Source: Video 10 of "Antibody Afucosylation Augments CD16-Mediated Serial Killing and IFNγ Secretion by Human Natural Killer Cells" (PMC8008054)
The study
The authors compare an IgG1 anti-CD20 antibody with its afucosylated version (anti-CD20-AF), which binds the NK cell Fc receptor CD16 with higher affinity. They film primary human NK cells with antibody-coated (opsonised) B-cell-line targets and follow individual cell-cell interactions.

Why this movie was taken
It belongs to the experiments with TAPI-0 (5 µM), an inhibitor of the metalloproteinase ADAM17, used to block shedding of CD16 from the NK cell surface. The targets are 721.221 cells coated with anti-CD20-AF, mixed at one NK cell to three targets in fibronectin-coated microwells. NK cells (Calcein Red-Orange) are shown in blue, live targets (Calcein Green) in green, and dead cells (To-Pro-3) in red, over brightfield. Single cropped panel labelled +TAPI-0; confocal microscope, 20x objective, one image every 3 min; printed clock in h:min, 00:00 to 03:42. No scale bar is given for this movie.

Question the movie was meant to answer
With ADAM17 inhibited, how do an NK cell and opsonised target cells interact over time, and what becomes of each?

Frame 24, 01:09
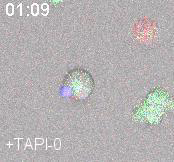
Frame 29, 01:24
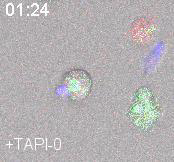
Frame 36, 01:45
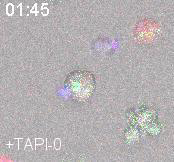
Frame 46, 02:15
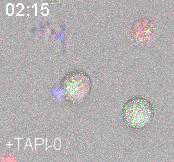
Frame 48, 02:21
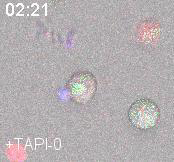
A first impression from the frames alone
Residual Calcein Green persists as a patch on the side facing the NK cell and survives membrane failure. Seen: as calcein is lost elsewhere, a bounded patch remains near the contact from about 01:03. It stays there for more than 2 h, and it outlasts To-Pro-3 filling at 03:18-03:42. Inference: a freely diffusing dye needs a barrier to stay confined, so the patch may be a sealed compartment, condensed cytoplasm or a membrane-repaired pocket on the synaptic side, with the nucleus pushed to the other side. Preservation nearest the attacker is the opposite of what local perforin damage would simply predict.

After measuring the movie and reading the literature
Green dye patch persists in killed target cell
As one B cell is slowly killed by an attached NK cell, a small patch of its green live-cell dye stays visible for hours and outlasts membrane failure, but across the few dying cells measured the patch does not consistently face the attacker.

What could not be tested comes first. Whether the dye in the patch exchanges with the rest of the cell, what organelle it lies in, and whether membrane was repaired need bleaching, markers and 3D data that these files do not hold. The synaptic claim could be tested only by asking whether remnants in other dying targets face the NK cell. They do in 2 of 5 targets, counting this one, so a general rule is not supported.

The observation itself stands, for one target. Calcein is a small dye that should fill the cytosol and escape when the membrane fails. In this B cell a bounded green patch stays at about 28-39 units from frame 5 to frame 71 and about 20 at the end, while the rest of the cell is near background. The green channel alone shows it through To-Pro-3 filling to the last frame. A neighbour without an NK cell loses its green over the same time, though it blebs and so is not a clean bleaching control. The movie is a noisy, partly clipped overlay, so constancy is approximate.

Two details of the first reading change. A concentrated green area is present from the start, not from 01:03. And it did not consistently face the NK cell while that cell was crawling round the target: 2-7 of 18 frames within 45 degrees, against 4.5 by chance. Once the NK cell parked, 40-48 of 50 frames were aligned by all five measures. That is strong, but it is one static pair. I first read the early position as opposite the NK cell; with green alone that weakened (4 of 18 frames beyond 90 degrees), so I claim only that facing was not consistent.

Elsewhere, a local remnant after To-Pro-3 entry is seen in 3 of 5 movies: both Video 3 targets, one in Video 12, one weakly in Video 11, and not clearly in Videos 1 and 2. Median angles are 151, 26, 83 and 136 degrees, with rough cell centres because of blebs. Fig. 5 of the paper also shows remnants away from the NK cell.

The likeliest cause is dye held in organelles or condensed cytoplasm after most cytosolic dye has gone. This is inference; a stained fragment or display threshold effect is not excluded. The nearest opened paper, PMC3464457, describes calcein leaking from killed targets in the same kind of assay. The source paper, all five figures and its supplement text do not discuss the remnant. The finding is real but probably ordinary, and its synaptic interpretation is not supported.

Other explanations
1. Sealed or repaired pocket, or protection on the synaptic side (about 8%). For: 40-48/50 late frames within 45 deg; a second target (Video 3 second) also faces the contact; To-Pro-3 lags slightly in the patch area. Against: the 50 frames are one static pair (n=1); 3 of 5 targets do not face; To-Pro-3 signal does enter the area; the patch predates NK parking.
2. Target organelles drawn towards the contact (about 12%). For: same late alignment; target-side multivesicular-body enrichment is described (PMC11458426). Against: no marker; the patch stays near the centre until swelling; not seen in 3 of 5 targets.
3. Display artefact (about 10%). For: noisy, partly clipped, thresholded overlay. Against: present over 75 frames, moves with the cell, survives the change to a red background, found by five measures.
4. Stained fragment or apoptotic body attached to or inside the target (about 5%): not excluded in one plane.
The nucleus being on the far side is not shown: the pre-lysis R-B rise outside the patch (-15 to +12) is similar in the neighbour (-13 to +5).

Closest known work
Nearest opened: PMC3464457 (passages): microwell NK killing in which calcein is retained in the cytosol and leaks when the membrane is compromised. Same assay; the passages read do not mention a pool that survives lysis. What is left as new: a local remnant that outlasts To-Pro-3 entry in 1 target here plus 4 in other movies (one weak).
PMC4589801 (passages): intact extracellular vesicles hold calcein and lose it when permeabilised; supports a membrane-bounded pool, different system. PMC11458426 (first part): target-side multivesicular bodies gather at some NK synapses; no calcein, different cells. PMC5675397 (search result only): calcein+/PI- early apoptosis in Leishmania. Organelle retention of calcein is general knowledge, not verified in a paper opened here. Searches: checks.

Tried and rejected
My first reading that the patch was opposite the NK cell early (12/18 frames beyond 90 deg, median 120) did not hold for all measures: G alone gives 4/18 and median 49, G-R 7/18 within 45 deg; narrowed to 'no consistent facing'. Late NK angles after the NK cell turned red (frames 69-75) discarded. Total green per target rejected because NK blue makes it negative. Far-side red as a nuclear marker rejected: neighbour drifts too. Video 1 and 2 maps gave no convincing remnant, which counts against generality. NK detection failed in Video 3 frames 41-45 and Video 12 frame 86; the Video 3 second-target angles rest on 4 frames. Masks in Videos 3 and 11 include blebs, which shifts the cell centre and makes those angles rough.

